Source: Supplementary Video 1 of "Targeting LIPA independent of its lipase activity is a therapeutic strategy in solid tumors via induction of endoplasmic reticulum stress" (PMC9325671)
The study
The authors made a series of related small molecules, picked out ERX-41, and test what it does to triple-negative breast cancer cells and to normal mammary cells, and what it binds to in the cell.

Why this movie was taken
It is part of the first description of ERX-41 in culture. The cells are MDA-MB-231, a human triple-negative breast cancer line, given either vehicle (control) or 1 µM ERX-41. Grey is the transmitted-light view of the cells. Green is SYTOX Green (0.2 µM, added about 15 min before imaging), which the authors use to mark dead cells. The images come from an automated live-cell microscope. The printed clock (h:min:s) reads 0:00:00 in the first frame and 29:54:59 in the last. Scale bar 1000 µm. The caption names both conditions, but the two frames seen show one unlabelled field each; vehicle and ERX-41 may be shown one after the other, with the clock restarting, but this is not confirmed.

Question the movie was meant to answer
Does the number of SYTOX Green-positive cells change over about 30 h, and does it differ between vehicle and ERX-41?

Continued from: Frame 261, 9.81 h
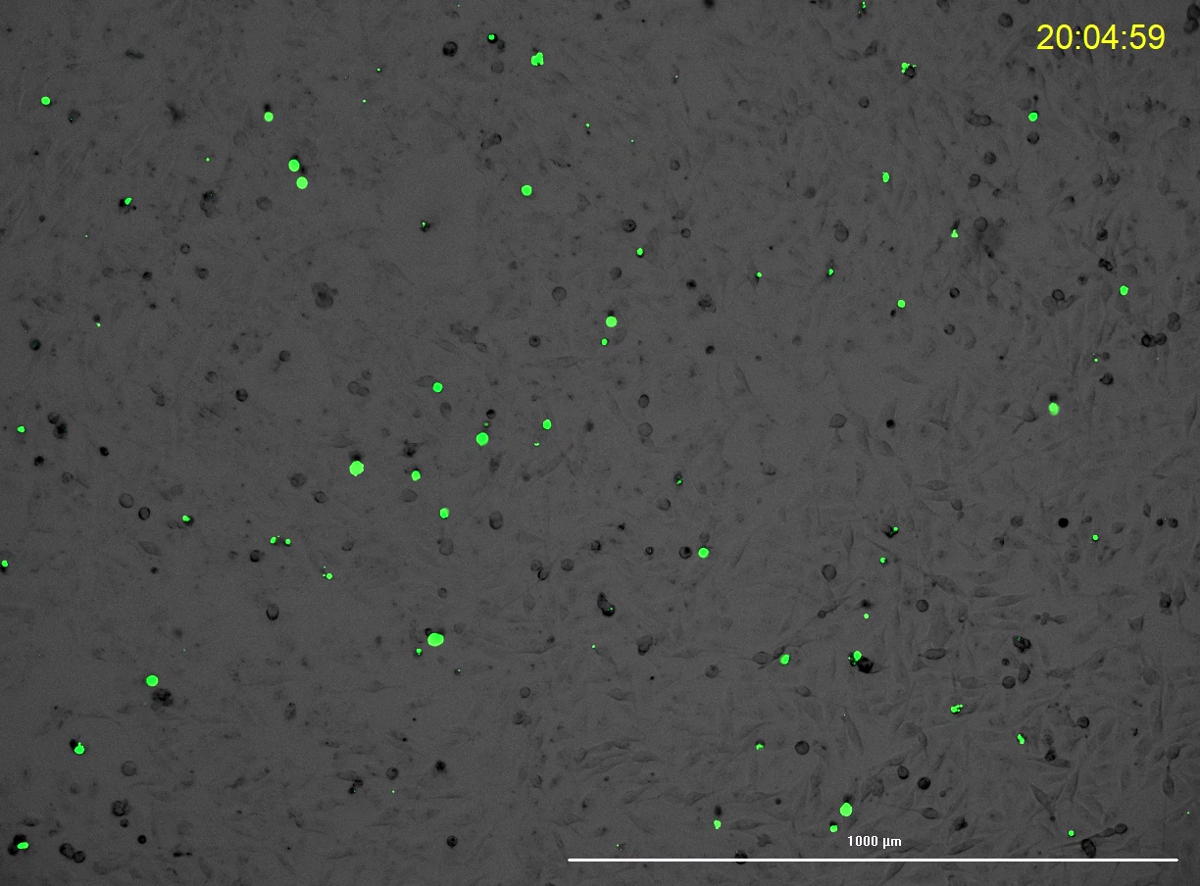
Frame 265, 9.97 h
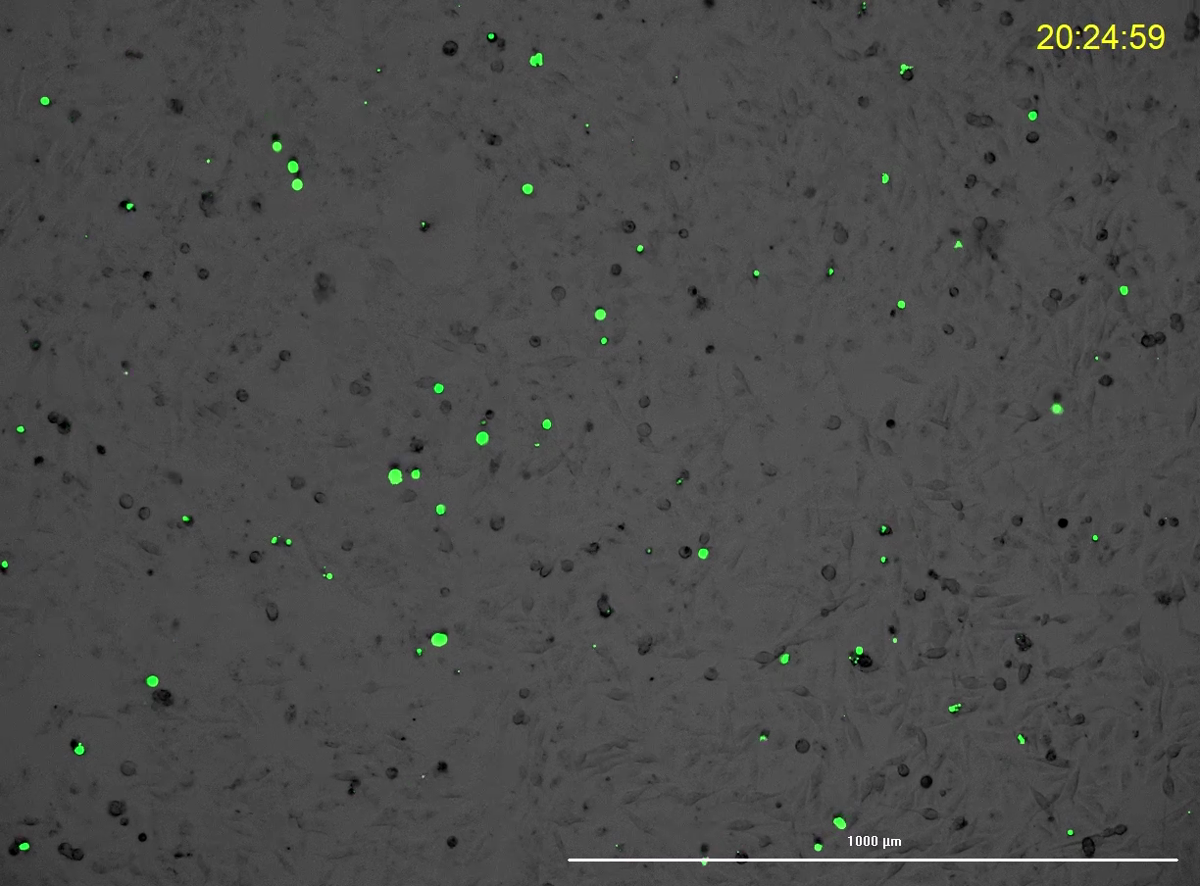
The vehicle culture still shows no wave of membrane failure over these 20 minutes: most cells exclude SYTOX, the spindle-shaped cells in the denser region keep their form, and the positive count stays about level.

Most of the visible change is dead material losing or shifting its hold. A large positive body in open substrate, which has been in the field for hours and has crept only slowly, now travels about 65 µm and stops beside a smaller body that hardly moves. Its displaced transmitted-light image suggests that it sits above the attached layer, so a weak tether has probably slackened. Another body stays put for ten minutes, then shifts about 50 µm into line with a nearly stationary pair, as if a weak attachment gave way. Two tiny fragments each drift about 65 µm, mostly in the second ten minutes. Local flow in the medium probably carries them, while bodies still stuck down stay put.

One small, dark body beside a rounded cell gains a faint signal in place. It may be leaking, but it is too small to count confidently as a cell death.

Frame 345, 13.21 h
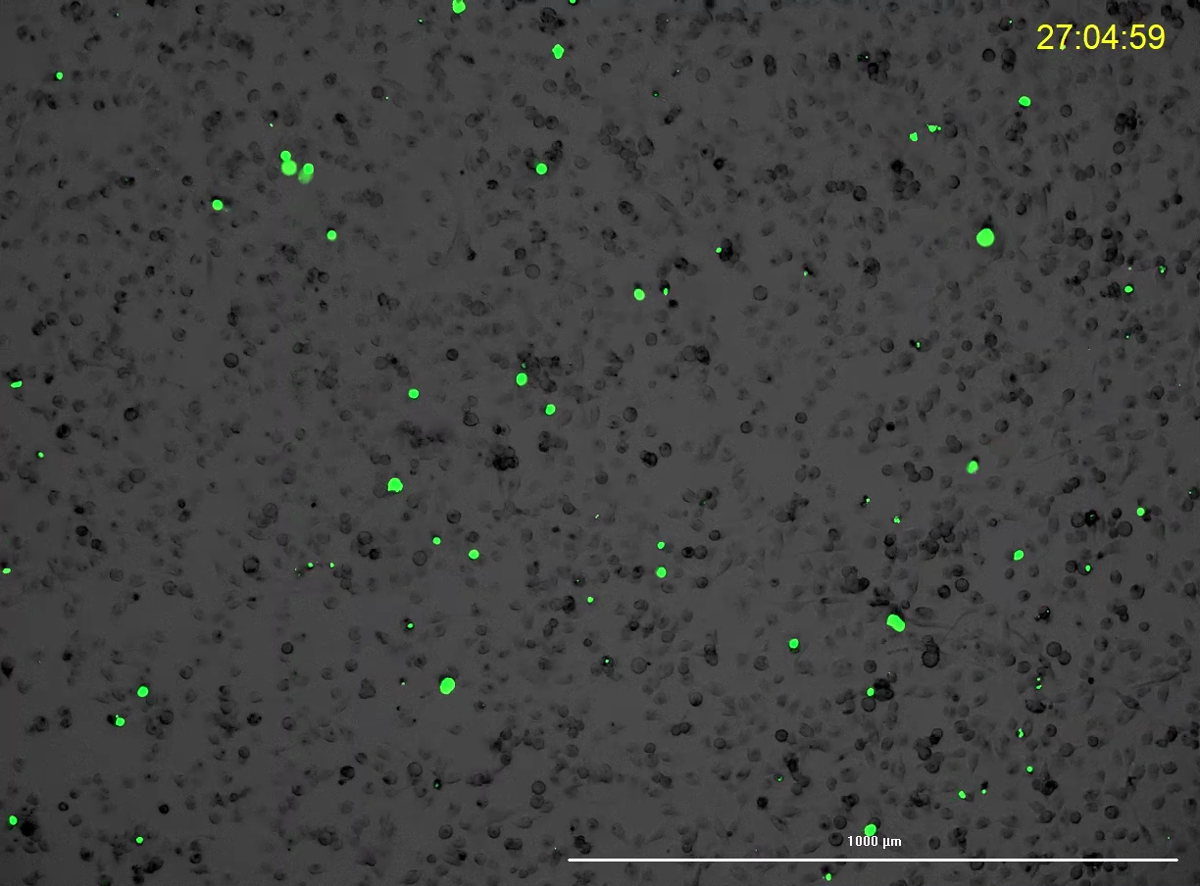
The vehicle population now largely loses its spindle form, without a matching loss of membrane integrity. Spindle cells still dominate the denser region at 21:24. More rounded cells appear by 22:44, many are short and compact by 23:44, and many have gathered into clumps by 24:44. Dark, rounded cells more than double, from about 400 to over 900 by 26 h, while others stay pale but have also lost their tapers; only a few elongated outlines remain at 27:04. Focus may add contrast, but it would not erase the long tapers. Mitosis would not hold so many cells round for hours.

Probably adhesions are weakening or actomyosin contraction is pulling the cell edges in. Yet nearly all these cells exclude SYTOX and the positive count stays roughly level, so their membranes remain sealed. No drug is present, so rounding alone is not a drug effect. The transmitted light dims by about a tenth over the same hour or two, so a change in the incubator or in lighting may coincide with the rounding; cooling or a pH shift could round a whole field, but neither is recorded.

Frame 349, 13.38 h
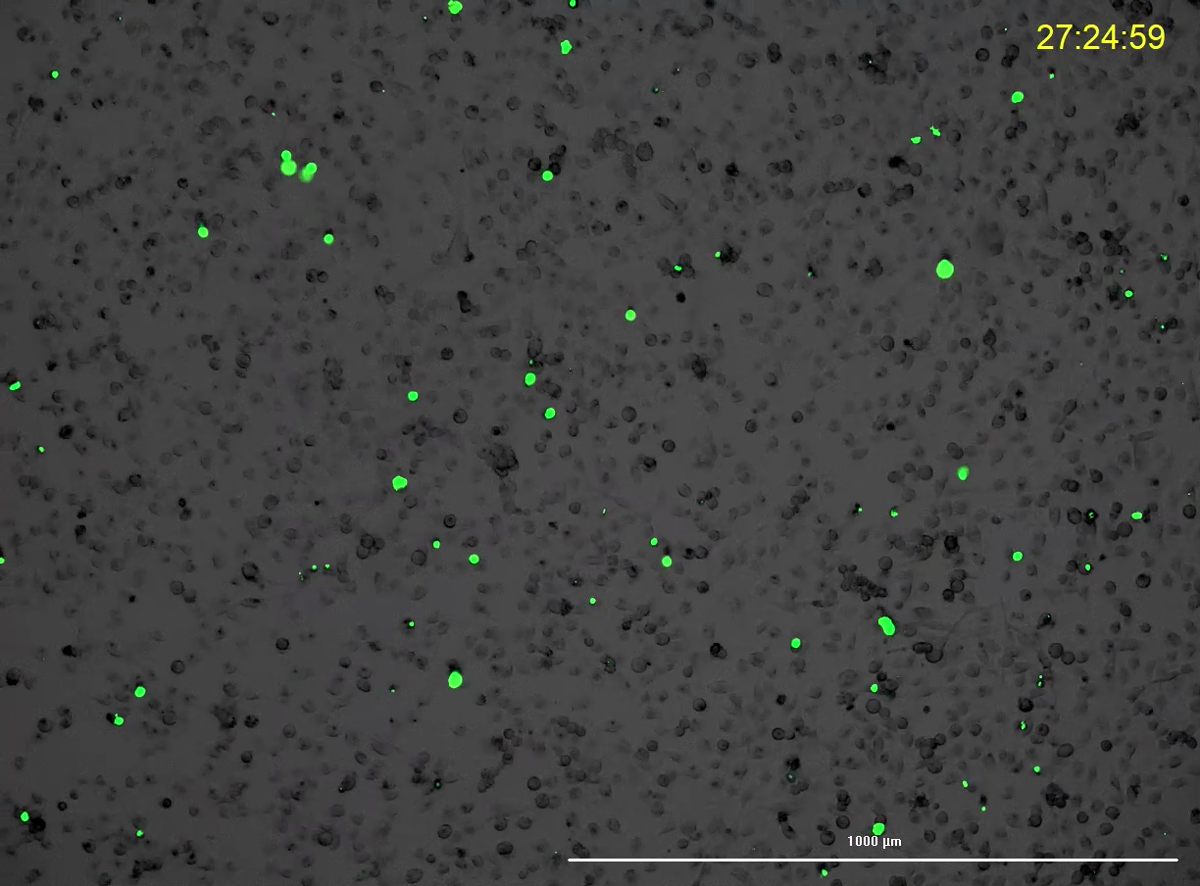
The vehicle culture stays in its rounded, dye-negative state: from 27:04 to 27:24 the compact cells do not respread, and the SYTOX-positive count stays about level. Membranes therefore still hold despite the lost spread form. A few long, faint outlines persist in the denser region, so some cells probably keep their adhesions. Rounded cells there rearrange, and one loose group changes its packing between frames, as expected if their grip on the substrate is weak, though small currents could contribute.

One apparent new death in a clump is better explained by capture. A small positive fragment moves about 45 µm by 27:14 into a group of rounded, dye-negative cells and stays among them. It probably stuck to their surfaces; engulfment cannot be seen at this scale. The large positive body covers about 60 µm in the first ten minutes, then turns and slows, consistent with drifting dead material.

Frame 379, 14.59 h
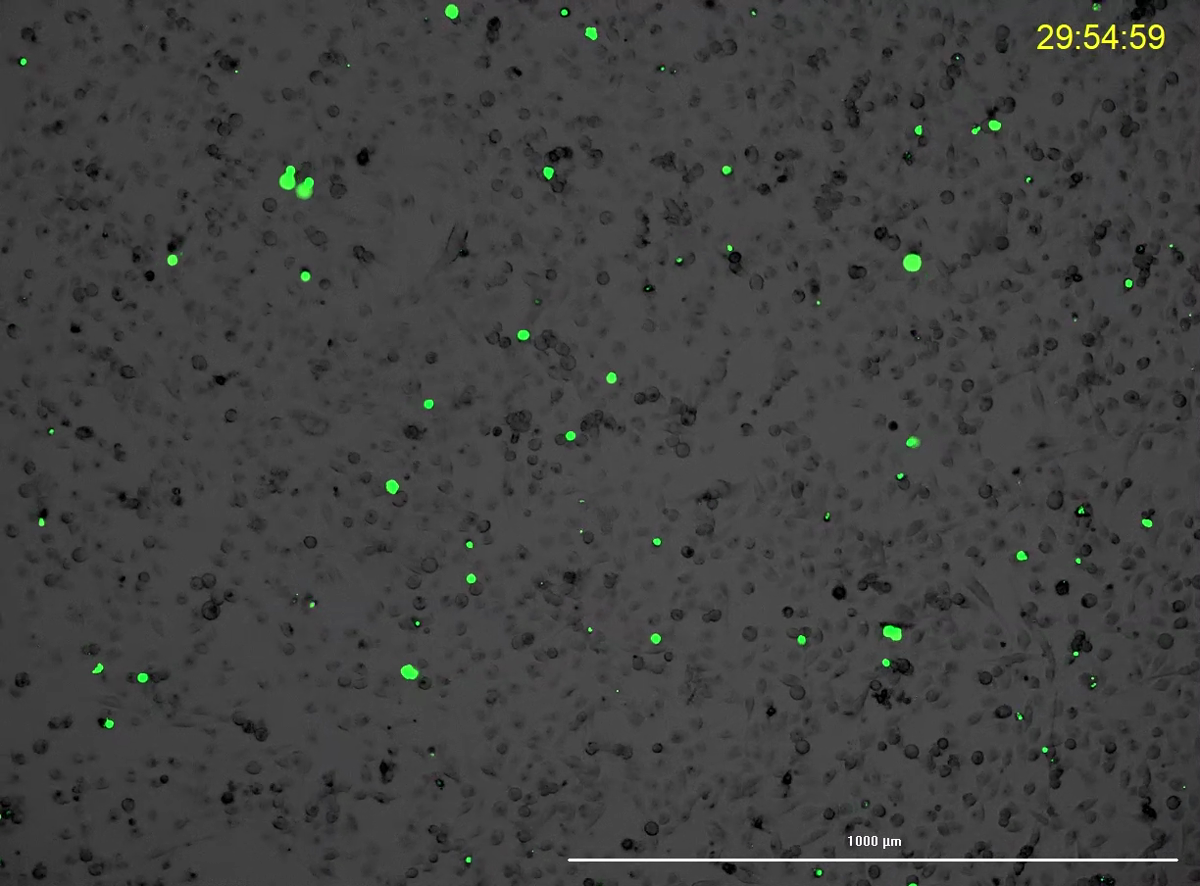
The vehicle culture reaches about 30 h with most cells still excluding SYTOX, so the rounding has not led to a wave of membrane failure. Most cells are still short and compact, some dark and clumped, others pale, and only a few long, tapering ones lie in the denser region. The dark, rounded share eases slightly, but there is no general respreading. The field also looks more crowded: about 1,300 dye-negative outlines, against roughly 900 at the start, when cells were also rounded. The population has therefore probably grown by division, which a toxic disturbance would not favour.

Death continues singly. A dark, dye-negative cell visible at 27:24 gains a speck shortly before 29:24 and becomes a full bright body by 29:54; its membrane failed in place. Another positive body, appearing by 29:04, could be a local death or drifting material. Several dead bodies shift roughly 100 µm over 2.5 h, and others fade or leave the field, so the count stays roughly level, with about one positive body for every twenty dye-negative cells.

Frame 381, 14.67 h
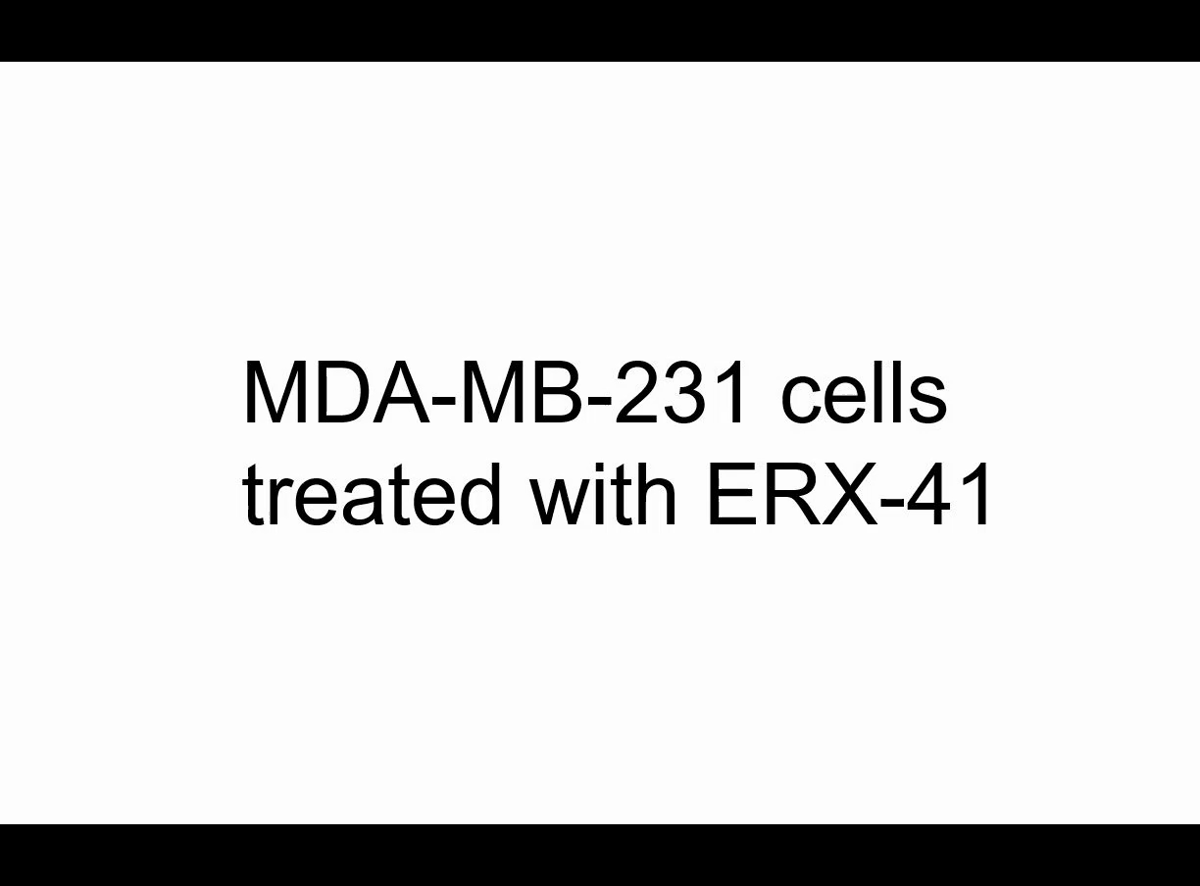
No cells are shown here: a title card announces MDA-MB-231 cells treated with ERX-41. The culture followed until now was the vehicle control, as the card before it stated.

The control therefore sets the baseline. Over 30 h most of its cells kept their membranes sealed against SYTOX, deaths were scattered and single, and the positive count drifted down as dead bodies faded or floated away. Most of its cells also lost their spread form after about 22 h without dying, so rounding alone cannot be read as a drug effect.

If ERX-41 kills through severe endoplasmic reticulum stress, as the study reports, membrane failure would probably come after a delay, since unresolved stress takes hours to commit a cell to death. The useful evidence will be many dye-negative cells turning SYTOX-positive where they sit, and when that starts.

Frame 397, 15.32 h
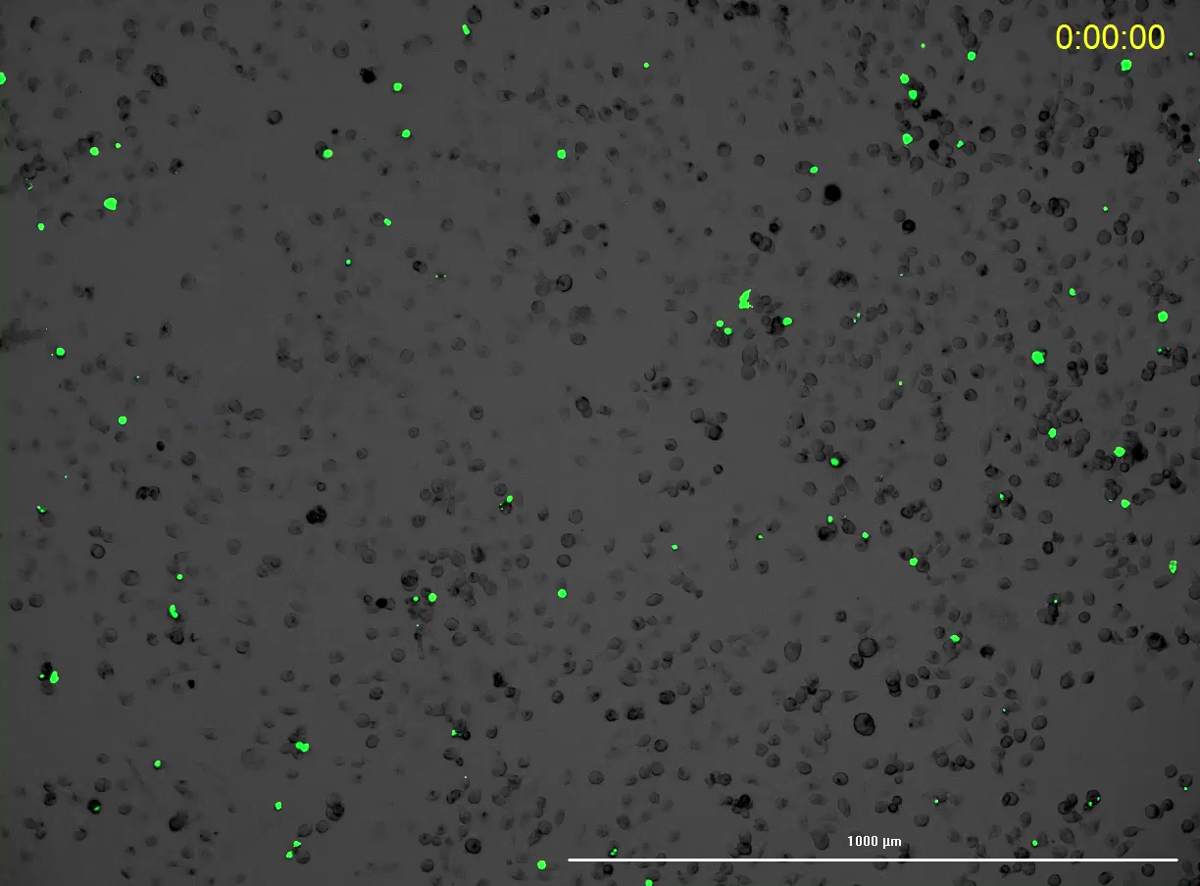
The ERX-41-treated culture starts from much the same state as the control did: of several hundred cells, most keep their membranes sealed against SYTOX. A few dozen positive bodies are scattered among them, from whole nuclei to specks, plus one ragged aggregate that is probably clumped dead material. The clock has restarted at 0:00:00 in a different field, so this is a new baseline, not a continuation. These bodies probably come from handling and ordinary turnover, although the time between drug addition and imaging is not given.

Most living cells are rounded, with few elongated outlines, as in the control's first hour. Recent plating explains this better than the drug.

The study reports that ERX-41 binds LIPA, a lipase, and disrupts protein folding in the endoplasmic reticulum. Such stress could begin while the plasma membrane is intact, so SYTOX would miss it. Whether these cells spread as the control cells did will be an early clue to their health.

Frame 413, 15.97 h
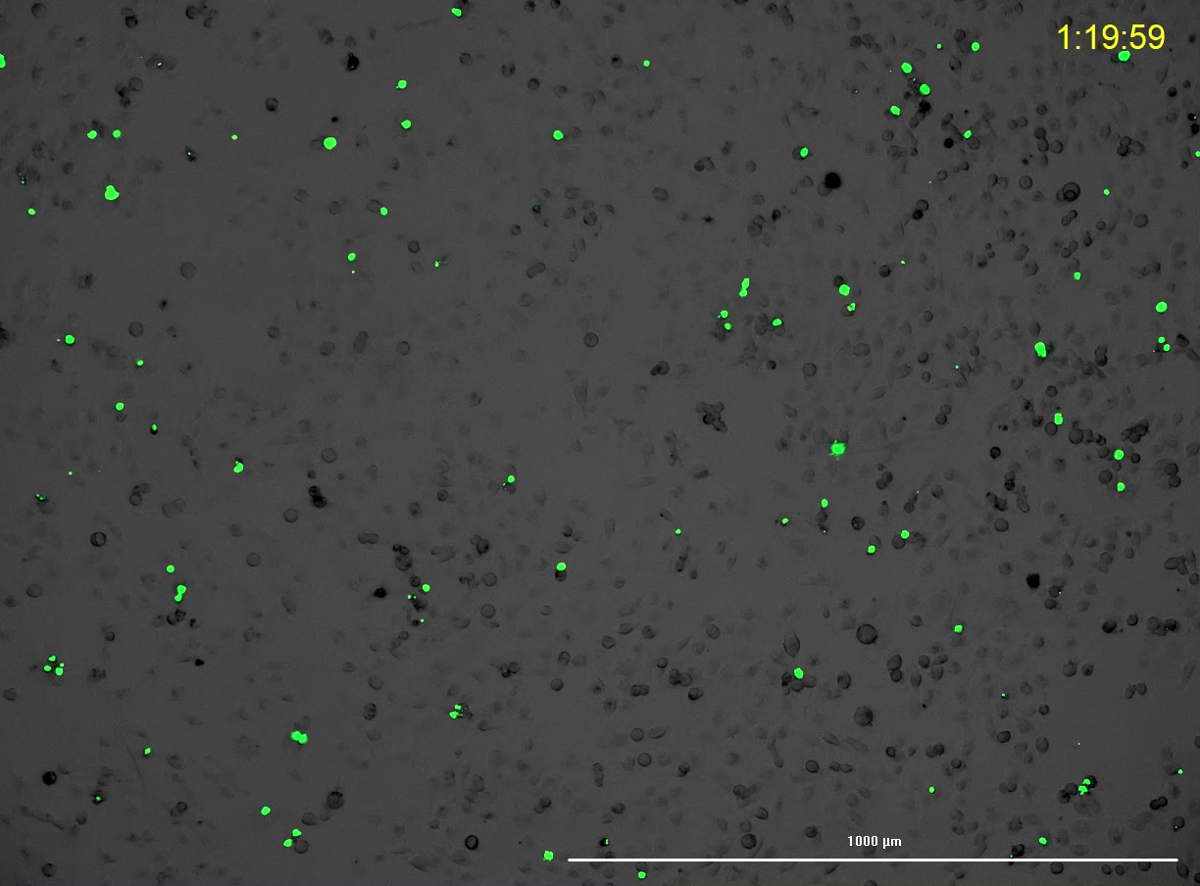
The ERX-41-treated cells attach and spread over their first 80 minutes, much as the control cells did. Many dark, rounded bodies thin into faint, flat outlines with open substrate between them, so adhesion and actin-driven spreading still work in much of the population. Focus may add to the fading. Endoplasmic reticulum stress could already be building, but it has not visibly stopped this.

Membrane failure remains scattered, with only a modest rise in SYTOX-positive bodies. One death can be placed: a rounded cell beside some positive fragments shows faint specks by 0:59:59 and a full bright body by 1:19:59, as expected when dye floods a nucleus. Nearby, an already positive body enlarges steadily and gains a ragged rim, perhaps as its chromatin decondenses and spills from a ruptured nucleus. Other newcomers in sparser areas may have died locally or drifted in. This early trickle resembles the control's and cannot yet be attributed to ERX-41.

